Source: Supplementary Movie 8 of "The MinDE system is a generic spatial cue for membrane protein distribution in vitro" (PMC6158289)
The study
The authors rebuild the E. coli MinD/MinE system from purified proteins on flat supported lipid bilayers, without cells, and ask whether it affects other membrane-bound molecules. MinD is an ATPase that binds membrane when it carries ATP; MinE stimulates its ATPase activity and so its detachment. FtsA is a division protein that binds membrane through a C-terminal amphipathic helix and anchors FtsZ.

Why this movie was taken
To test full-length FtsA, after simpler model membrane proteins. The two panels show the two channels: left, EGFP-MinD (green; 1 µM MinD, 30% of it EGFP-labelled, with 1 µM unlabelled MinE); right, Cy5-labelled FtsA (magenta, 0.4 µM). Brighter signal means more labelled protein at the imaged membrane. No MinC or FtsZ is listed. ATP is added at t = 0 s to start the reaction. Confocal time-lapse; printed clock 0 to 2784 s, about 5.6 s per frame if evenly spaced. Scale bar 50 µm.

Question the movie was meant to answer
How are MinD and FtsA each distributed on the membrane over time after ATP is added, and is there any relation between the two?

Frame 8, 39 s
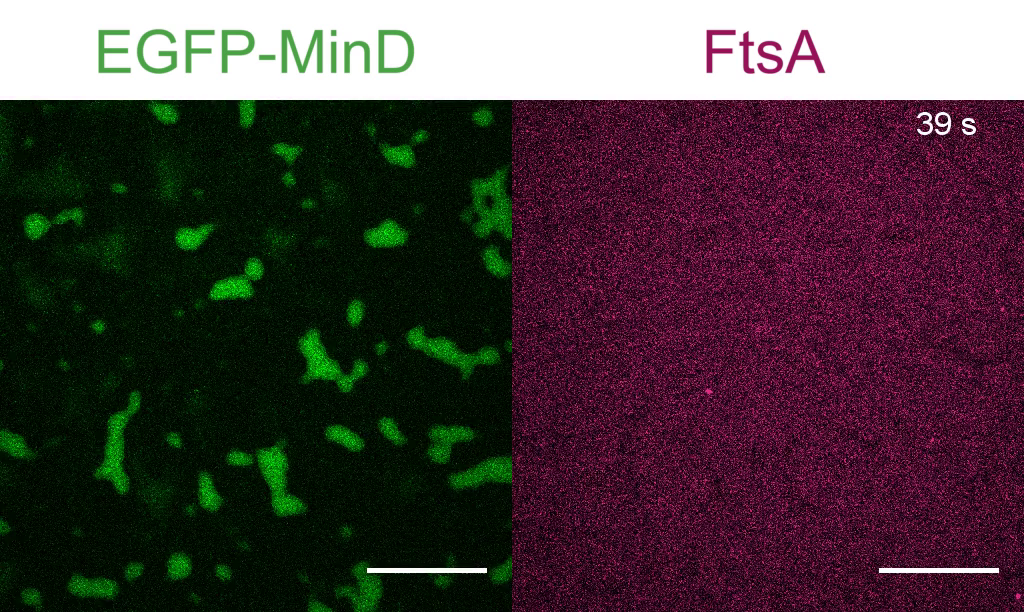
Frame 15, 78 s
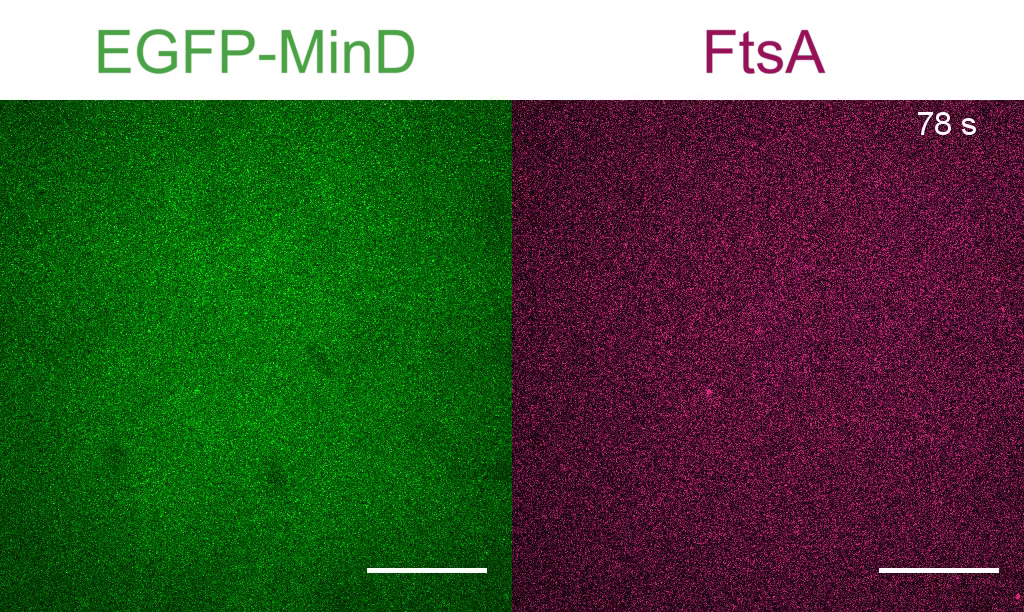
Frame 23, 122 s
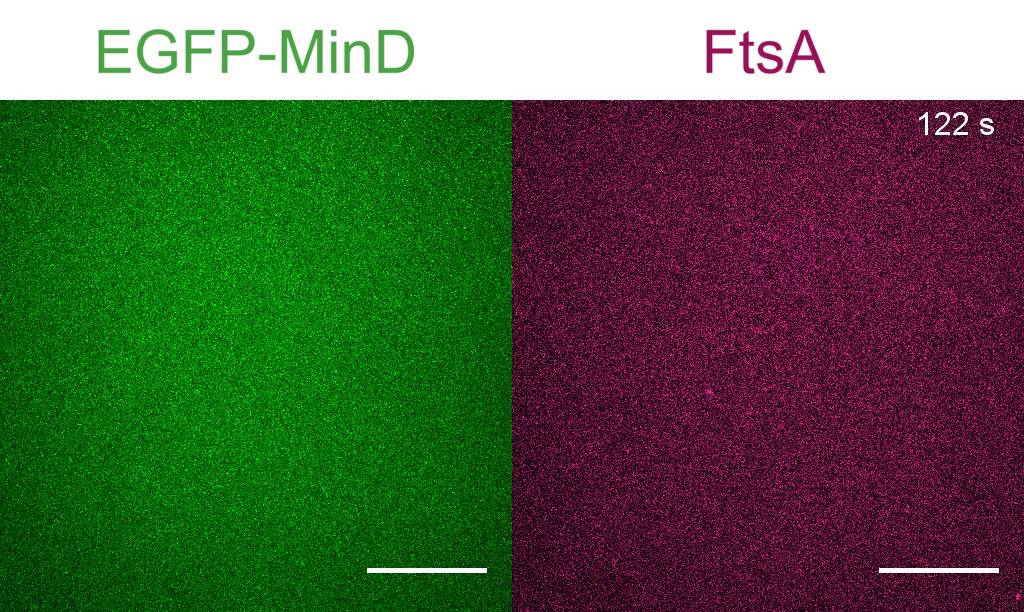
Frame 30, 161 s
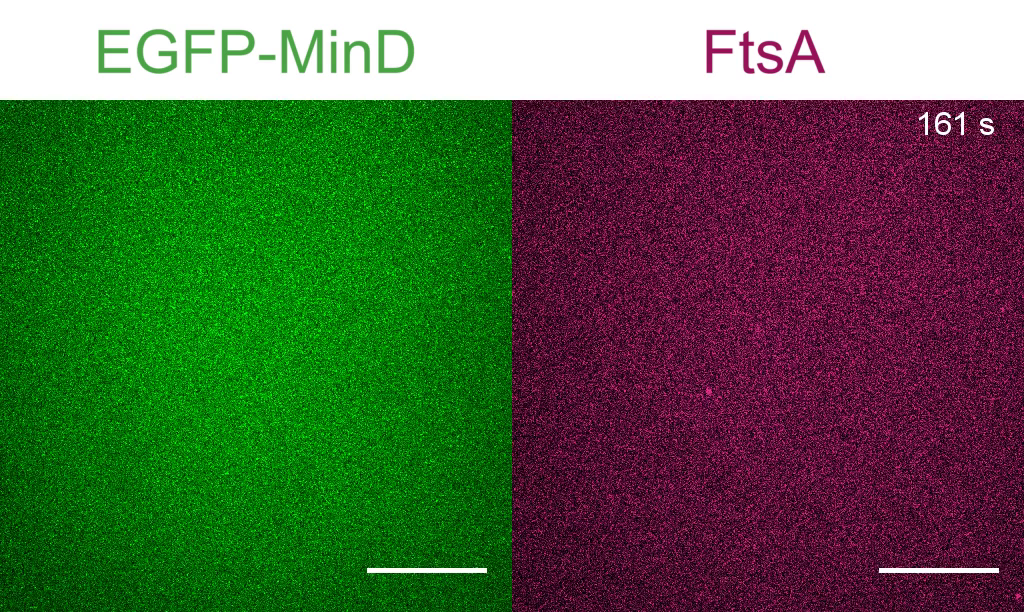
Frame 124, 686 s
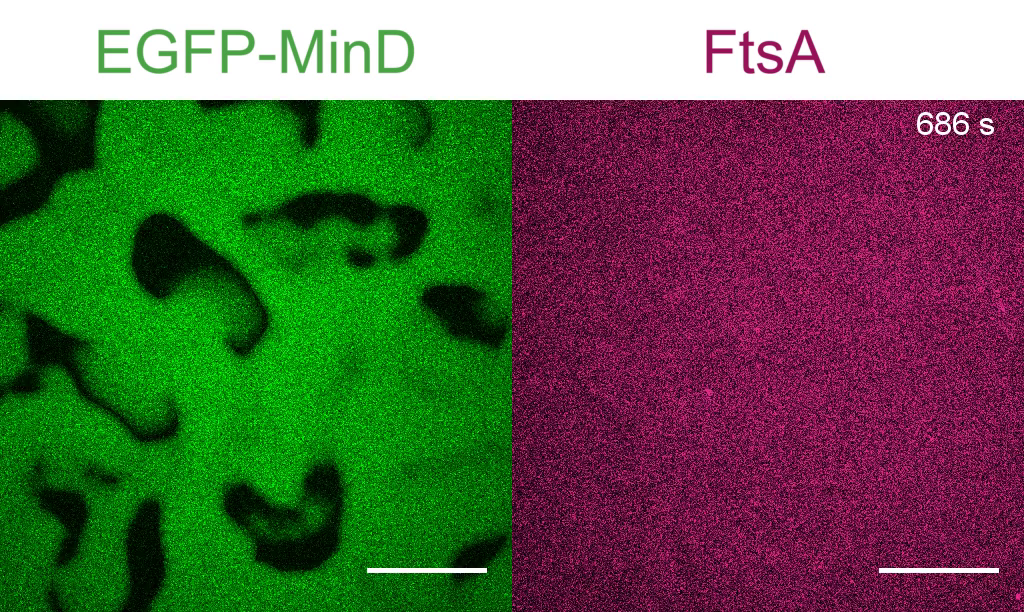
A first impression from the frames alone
FtsA is weakly anticorrelated with MinD and lags it; fresh broad gaps start without extra FtsA. Frames show faint FtsA lines along narrow MinD-poor bands (1428, 1528, 2081 s) and faint outlines of cleared areas (396, 552 s). Freshly opened broad gaps look unenriched (686, 1941, 2365, 2722 s). The notes place the FtsA maximum about 20 s after MinD leaves, when MinD is already returning from behind. Two inferences fit. FtsA may slowly diffuse or bind into free membrane. Alternatively, the soft returning edge of MinD may sweep FtsA into the shrinking gap, so the lines would be compressed FtsA rather than refilled membrane. Sweeping would be active redistribution of a division protein with no known specific MinDE link. The contrast is only a few percent.

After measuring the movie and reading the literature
FtsA avoids MinD and fills gaps late
In this one movie the division protein FtsA is slightly depleted where MinD coats the membrane and collects late in the gaps MinD leaves, so freshly opened broad gaps start with less FtsA than average; the source paper already reports the basic effect and likens it to tethered streptavidin, and whether FtsA is pushed, diffuses or binds is not settled.

What cannot be decided comes first. This is one FtsA movie, with no FtsA-only run, photobleaching or locked MinD. The cause of the delay is therefore untested, and the available test for a sharp pile-up in front of returning MinD went against sweeping.

The observation is real. When MinD coats the membrane FtsA is slightly depleted, and it recovers late. After frame 40, FtsA is most anticorrelated with MinD 11-22 s earlier. Of 1067 freshly opened broad-gap patches, 972 had less FtsA than the field mean; 53 of 57 narrow ones had more. FtsA rose in 620 of 732 broad patches that stayed open. Time-shifted controls gave 462, 30 and 369. The early waves fit less well: frames 10-40 show no clear negative correlation, and FtsA is briefly higher under MinD while gaps refill. Bleed-through has the wrong sign at frame 8 and the wrong scaling.

Mechanism is less clear. Streptavidin tied to lipids, treated by the authors as moving only sideways, shows the same dependence on gap width, three to four times stronger. In individual pixels both molecules rise more in narrow closing gaps than far from MinD. Field-mean FtsA does not follow gap area as full exchange with solution would require, but that test is weak. These points favour slow sideways redistribution, about 50%. Against it, at three and four open frames FtsA beside the returning edge is no clearly higher than mid-gap, while streptavidin is. FtsA also lags longer than streptavidin. Slow binding is nearly as likely, about 40%, and both may act. In Movie 2, five of five membrane-binding constructs anticorrelate with MinD and the non-binding control does not, as expected for a non-specific effect at the membrane.

The source paper already has the core. It says FtsA is regulated by MinDE and resembles streptavidin more than its isolated anchor, and shows this movie with a kymograph in Supplementary Fig. 15. Fig. 7b draws the reader's choice between piling up and even filling. Figs 1-3 plot the comparison cargo, not full-length FtsA. A 2022 paper repeats FtsA patterning more strongly in another mix.

What is left is a modest refinement: numbers for lag, width and open time, and a hint that FtsA lies between permanent cargo and exchanging protein. Photobleaching FtsA in a carpet and in a gap would test it.

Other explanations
1) Slow binding and unbinding with MinD competing for membrane, about 40%. For: broad-gap FtsA rises with open time in 620 of 732 patches; no edge pile-up at 3-4 open frames; slow decay after MinD returns; mCh-MTS constructs that exchange with solution also anticorrelate. Against: rise is larger in narrow gaps in 3 of 3 epochs; full exchange does not fit the field mean, a weak test. A mixture of 1 and lateral transport is quite possible.
2) Compression alone by the soft returning MinD edge, about 5%. Against: a check, and FtsA stays high under returning MinD (frame 72).
3) Bleed-through, channel delay or display artefact, under 5%. Against: wrong sign at frame 8, scaling with FtsA brightness, flat shifted controls.
4) Fixed membrane texture, under 2% for the moving signal. The time-mean FtsA map does resemble the early FtsA map (r 0.57-0.82), but moving bands vanish on time shift.

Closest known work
PMC6158289 (source, opened) is nearest: same movie, same FtsA effect, streptavidin-like reading; it lacks the lag and the width and age dependence. PMC9262947 (opened in part): FtsA alone with MinDE in a PURE mix gives sharper patterns; calls the 2018 result 'low-amplitude anticorrelated patterning'; FtsZ anchored by FtsA* peaks at the rear of MinDE oscillations. PMC6803595 (review, opened in part): states the propagating diffusion barrier. Shih 2019, Biophys J, known only from a reference list, not opened. Left as new: only the numbers for lag, gap width and open time, and the missing edge pile-up in this one movie.

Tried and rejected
Bleed-through: rejected. Time-shift controls: signal vanishes. Field-mean conservation: speaks against full exchange only. Edge versus mid-gap at equal open time: finds the streptavidin pile-up, not one in FtsA at 3-4 frames. Same-pixel version: larger rise in narrow gaps, but those pixels start lower, so it is not decisive. Time-mean accumulation: FtsA correlates with time in gap (r 0.24-0.41; shift null within ±0.08), but the same test gave -0.08 and 0.01 in streptavidin, so it cannot identify transport. Not possible here: FtsA-only, FRAP, ATP-locked MinD, a second FtsA movie.

